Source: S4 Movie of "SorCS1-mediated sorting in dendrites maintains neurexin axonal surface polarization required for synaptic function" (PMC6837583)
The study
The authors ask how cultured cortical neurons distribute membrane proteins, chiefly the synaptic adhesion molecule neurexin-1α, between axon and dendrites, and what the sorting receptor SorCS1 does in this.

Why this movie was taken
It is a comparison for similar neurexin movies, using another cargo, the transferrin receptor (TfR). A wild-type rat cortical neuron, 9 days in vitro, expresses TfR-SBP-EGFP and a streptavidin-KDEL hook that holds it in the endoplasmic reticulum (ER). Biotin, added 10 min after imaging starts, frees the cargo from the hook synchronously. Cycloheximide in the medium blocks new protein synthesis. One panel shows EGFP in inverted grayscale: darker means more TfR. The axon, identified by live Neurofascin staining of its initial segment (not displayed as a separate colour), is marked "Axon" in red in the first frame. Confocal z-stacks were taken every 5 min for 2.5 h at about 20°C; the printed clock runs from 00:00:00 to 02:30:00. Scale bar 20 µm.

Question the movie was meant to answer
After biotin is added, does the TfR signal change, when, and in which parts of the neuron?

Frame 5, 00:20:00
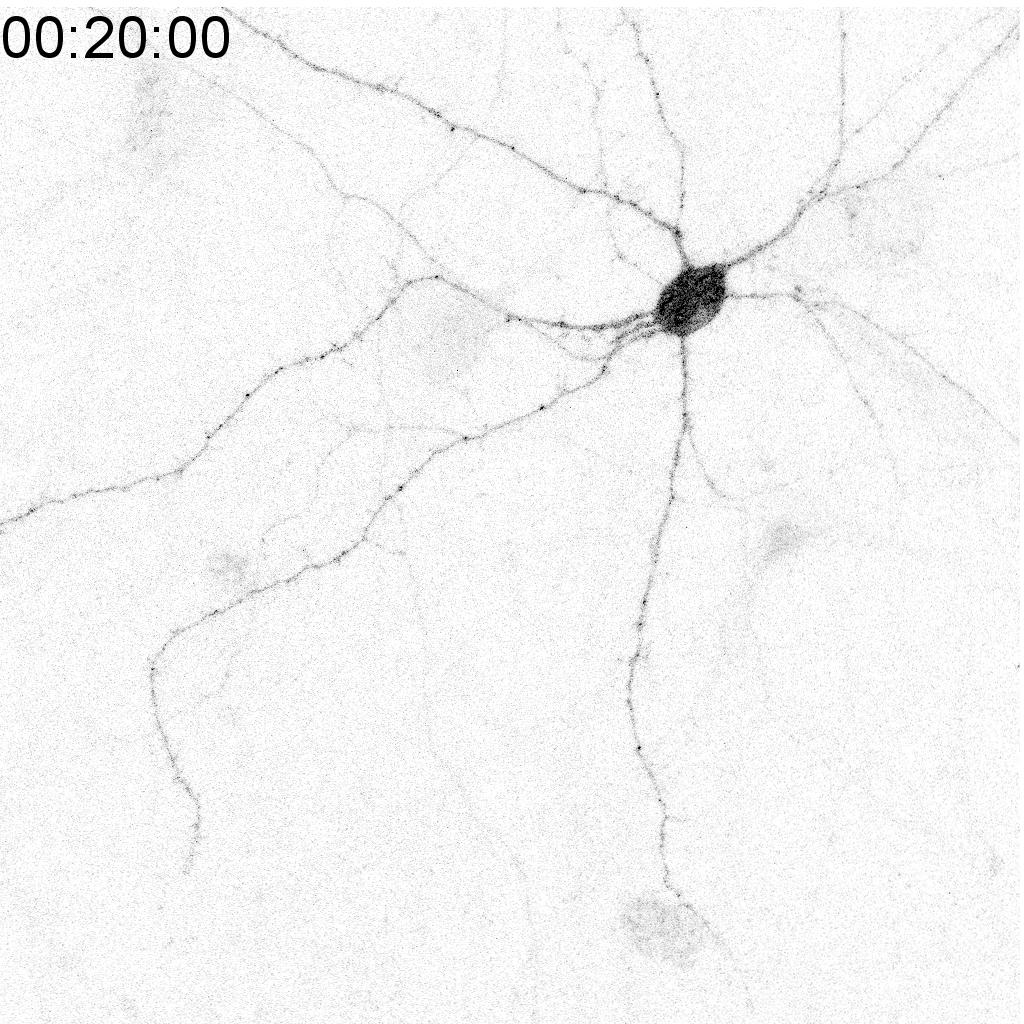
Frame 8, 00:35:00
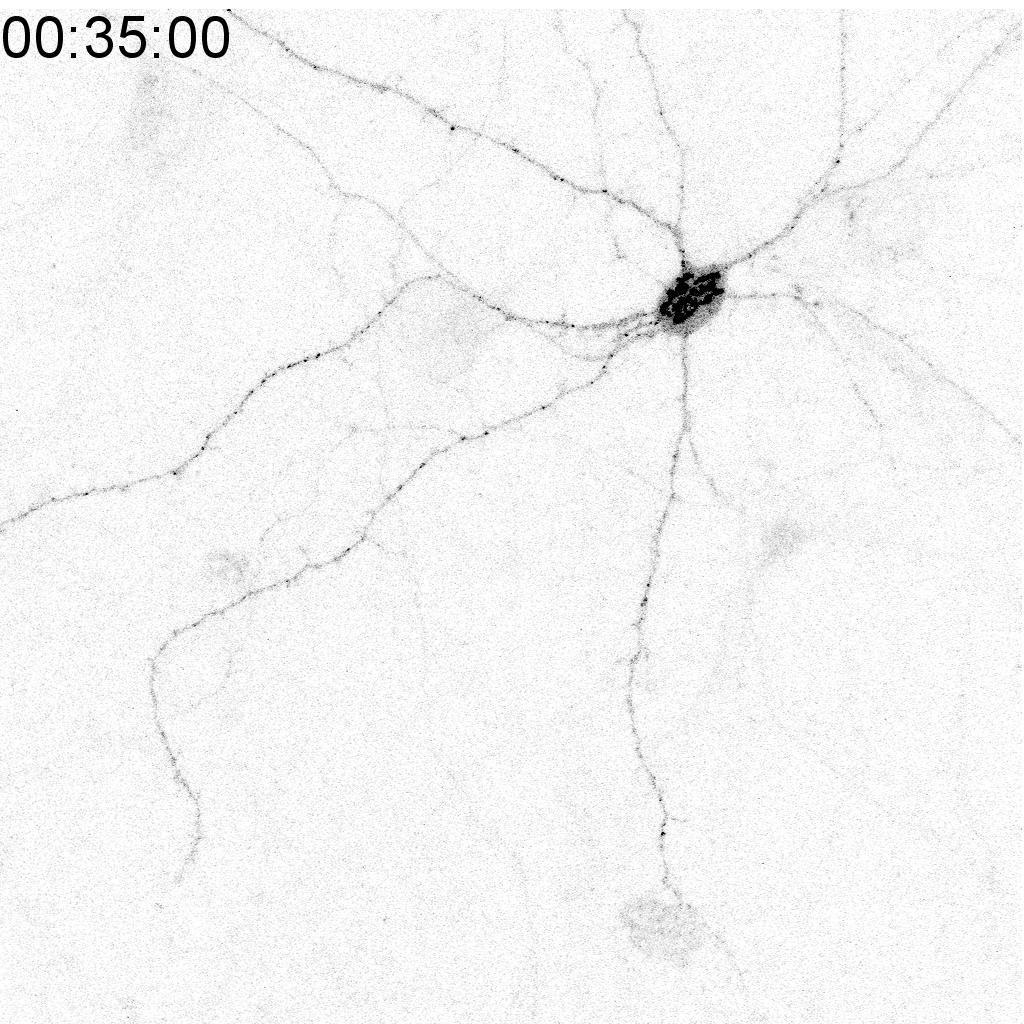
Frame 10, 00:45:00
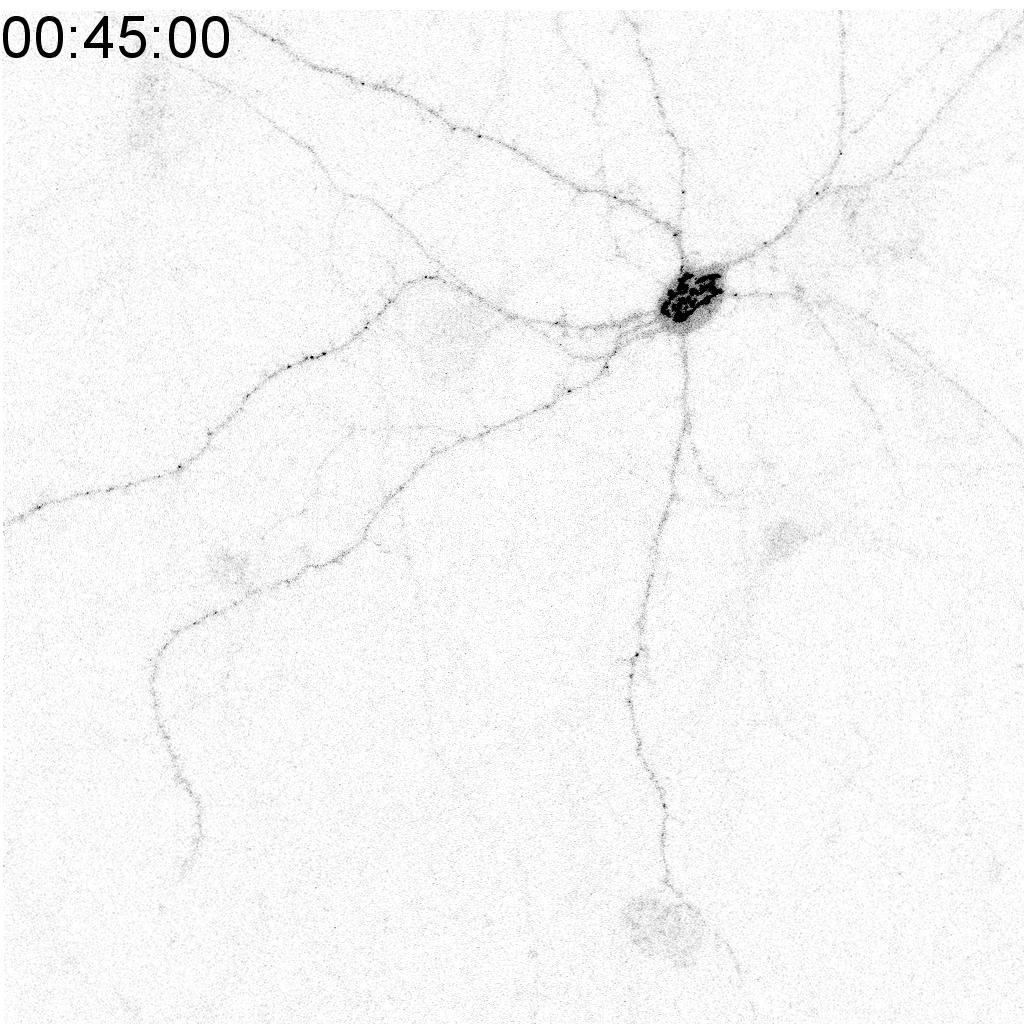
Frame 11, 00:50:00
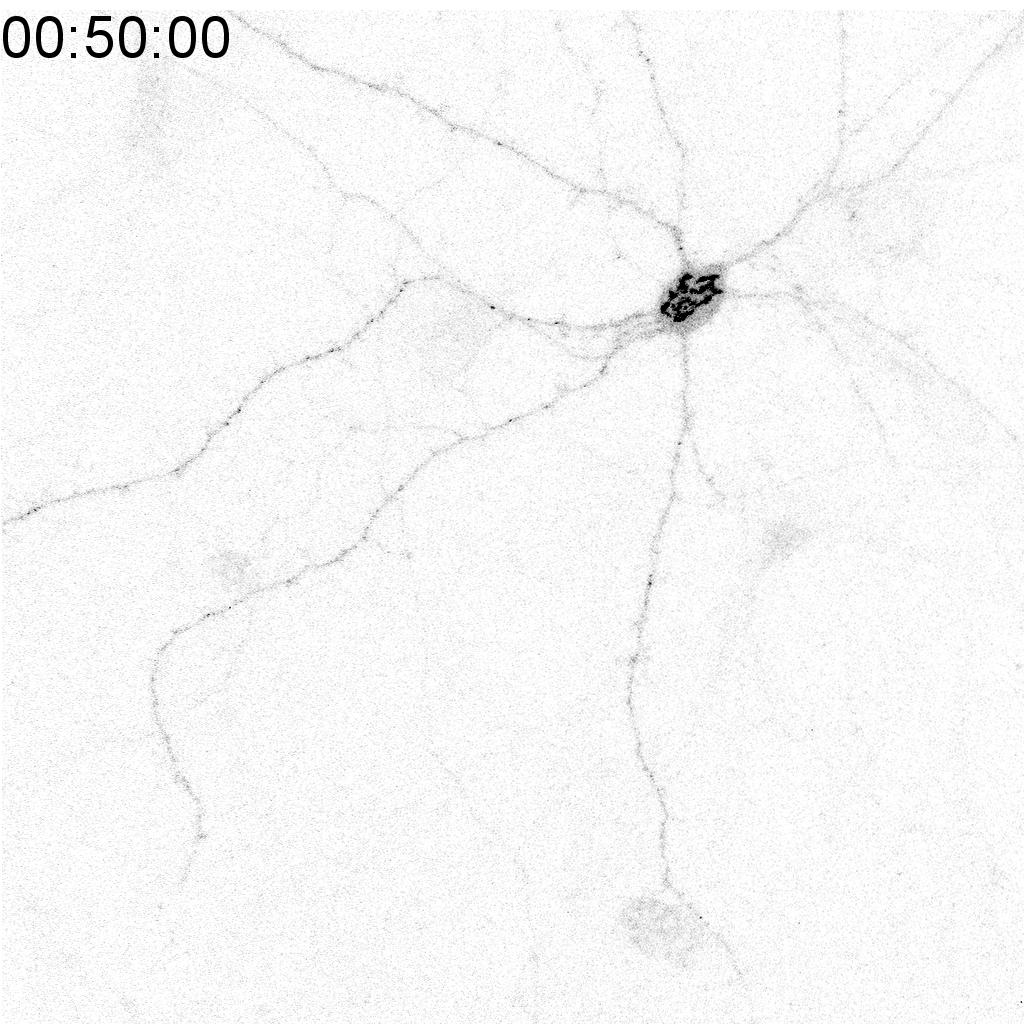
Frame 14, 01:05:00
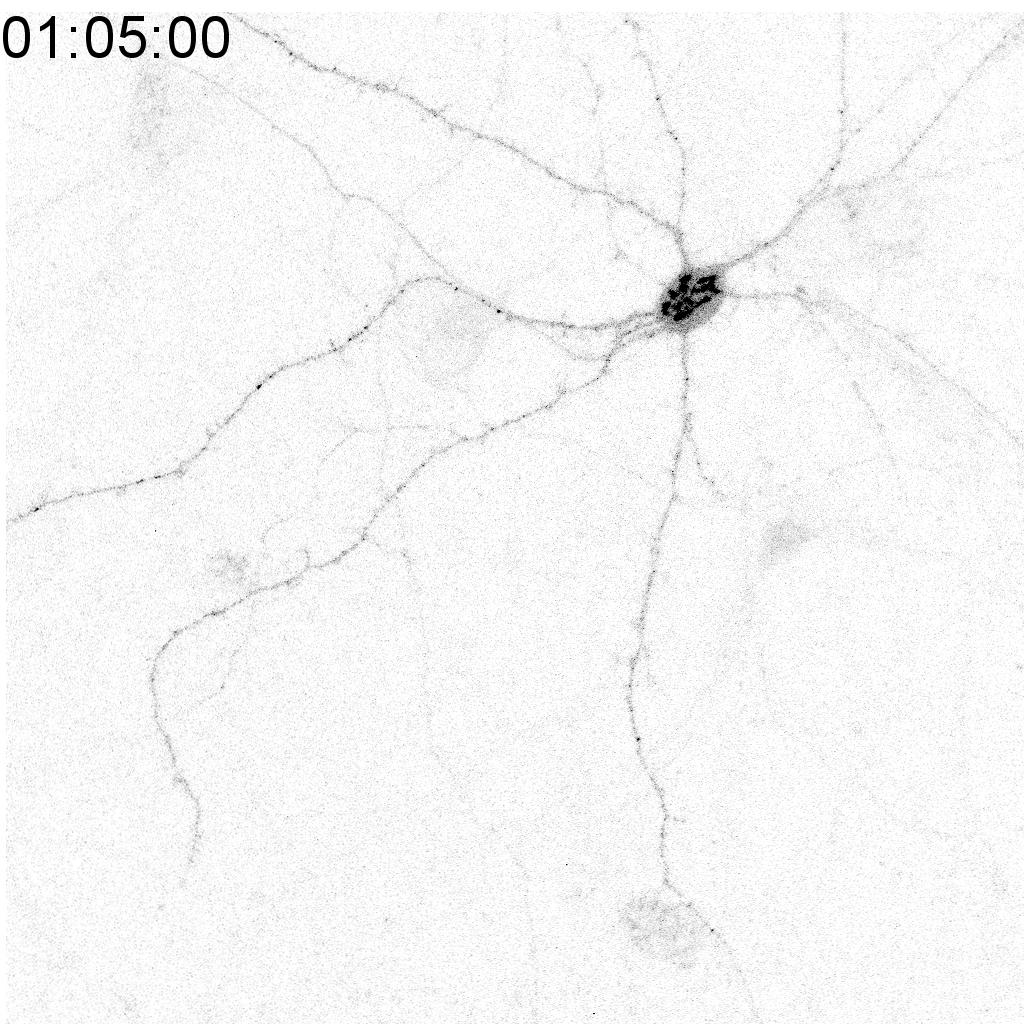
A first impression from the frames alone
TfR puncta keep returning to the same few dendritic sites, often beside protrusions or kinks, after those sites have emptied. Frames: the notes treat the ~80 µm cluster as a temporary gathering that dispersed by 50 min. Across the whole movie, strong puncta occupy nearly the same stretch at 20-25, 35-45, 55, 75-80, 115-120 and 145-150 min, with weaker or shifted signal between. The swelling at ~107-109 µm is occupied at 75, 90-100 and again at 120 min, and the kink beyond it at 35, 45, 70, 80, 110 and 140 min. The swelling already shows a dark spot before biotin. Inference: mobile carriers may pause at fixed docking places, such as spine bases, local ER-Golgi intermediates, endosomal stations or cytoskeletal obstacles, so the place lasts longer than the carrier. Local ER complexity before release may mark these places. Chance recurrence in a dendrite rich in puncta is the main alternative, and a locally thicker dendrite would also look darker.

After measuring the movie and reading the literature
Cargo spots revisit one dendrite stretch, weakly
Bright transferrin-receptor spots do come back to the same places on one long dendrite (a stretch about 80 µm out holds one in 17 of 27 frames), but only modestly more often than chance and local brightness predict, and whether fixed docking places cause this is untested.

What decides between docking places and ordinary traffic was not available: no volume fill, no ERGIC, endosome or actin marker, and no fast TfR imaging. The cause is therefore untested. What can be counted is whether spots return to the same places.

They do. On the straightened left dendrite, spots are almost absent before biotin and number about 190-240 afterwards. The stretch 78-84 µm from the soma holds one in 17 of 27 later frames, the swelling in 8 and the kink in 6, close to the times listed. Signal really falls to baseline between visits. Drift, repeated frames and false detections do not explain this.

Is it more than chance? Against positions drawn by local brightness, returns within 1.5 µm are in excess on 2 of 3 dendrites: left 1.24-fold, lower 2.1-fold, down 1.1-fold and not significant. The lower value goes against a purely ordinary reading; standing puncta there may contribute, untested. A fourth short piece showed no excess.

Of the three named sites, only the 80 µm stretch beats its local expectation (17 vs 9.2 frames, p=0.003), and a search over all positions makes that unremarkable (p=0.33, earlier baseline). The swelling (p=0.07) and kink (p=0.27) do not stand alone. Around 85-115 min the swelling looks passed by a slowly shifting group.

If places were fixed, the first half should predict the second. It does so on 1 of 3 dendrites, at 3 µm only (rho 0.44; left 0.06, lower 0.13). This test would usually detect 30% of spots at fixed sites, but not 15%. The link with protrusions or kinks fails in 0 of 6 automatic sets enriched, while three hand-picked sites show a weak link (12.6% vs 8.6%).

In neurexin movie S1, 4 of 4 dendrites and the labelled axon show a weak excess against shifted patterns, 2 of 4 dendrites at long gaps; brightness was not controlled there. The no-biotin control movie was not opened.

The source paper uses TfR only as a somatodendritic control. Fig 2 maps no repeat sites, and the S3 Fig image could not be opened. The nearest opened work, PMC5624785, reports stationary and mobile dendritic cargo puncta and stalling at 20 °C, the temperature here; PMC6669925 reports organelles pausing at actin patches.

I conclude that the repeats are real, modest in this dendrite, and mostly expected from dense traffic on an uneven dendrite. One stretch remains a candidate stop-over.

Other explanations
1. Fixed docking places reused by different carriers, about 15%. For: 80 µm stretch, emptied returns, three hand-picked sites, lower-dendrite excess. Against: of 6 automatic protrusion/kink sets on three dendrites, 0 are enriched over the brightness-weighted null (left protrusion p=0.17, one protrusion only; the rest p>=0.66), and lower protrusions and down kinks fall below the shift null (median baseline; not rerun with the better baseline). No stable map on 2 of 3 dendrites. Power limit: simulation would usually reveal 30% of events at fixed sites, but not 15% (simulated with the larger median-baseline event set).
2. A resident compartment that refills, dims or shifts, about 15%. For: published stationary dendritic ERGIC puncta and stalling at 20 °C, the imaging temperature here. Against: positions wander within the 6-µm stretch. Undecidable at 5-min frames.
3. Brightness or volume alone, about 8%. For: left event density follows post-release baseline (rho 0.39). Against: not significantly pre-biotin intensity (rho 0.20, p=0.18); 21.5% of events near standing bands vs 24.4% expected.
4. Drift, splicing or false detection, about 2%. Focus was not measured; z-stacks with focus lock are stated.

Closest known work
Nearest: PMC5624785 (opened). Inducible release in cortical dendrites; cargo gathers in dispersed ERGICs and TfR-marked recycling endosomes, with mobile and stationary puncta and stalling at 20 °C. Same: synchronous release, distributed dendritic stations. Differs: GluA1/NL1; the passages I read do not test repeat occupancy after emptying. PMC6669925 (opened): lysosomes and peroxisomes stall at F-actin patches, about 23% of patches at spine bases; differs in organelles, actin channel and fast imaging. PMC11326776 (opened): GluA1 vesicles confined near stimulated sites by shaft actin. PMC7873188 (abstract only): axonal vesicles pause at microtubule ends. Left as new: only a count of repeat occupancy of newly released TfR over 2 h in one cell, with a modest excess and no known cause.

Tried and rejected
Median-baseline tests gave no excess within 0.8 µm at long gaps and jitter-null deficits. A site's own median can hide repeated occupancy, so I reran the pair test with three other baselines; the excess rose. The flat baseline gives 1.39-1.43x on the left and 2.6-2.8x on the lower dendrite at 1.5 µm against brightness, but includes standing structure. The short 'upL' piece (19 visits) showed no excess. A check failed and was redone as a check. A check stopped at a path outside the frame, so one S2 dendrite, S3 and the kymograph picture are missing. The 'upL' trace jumped neurites and was cut to 36-70 µm; the down trace was cut at 96 µm, before it leaves the neurite. Many windows and thresholds were tried; p values are not corrected except where stated.

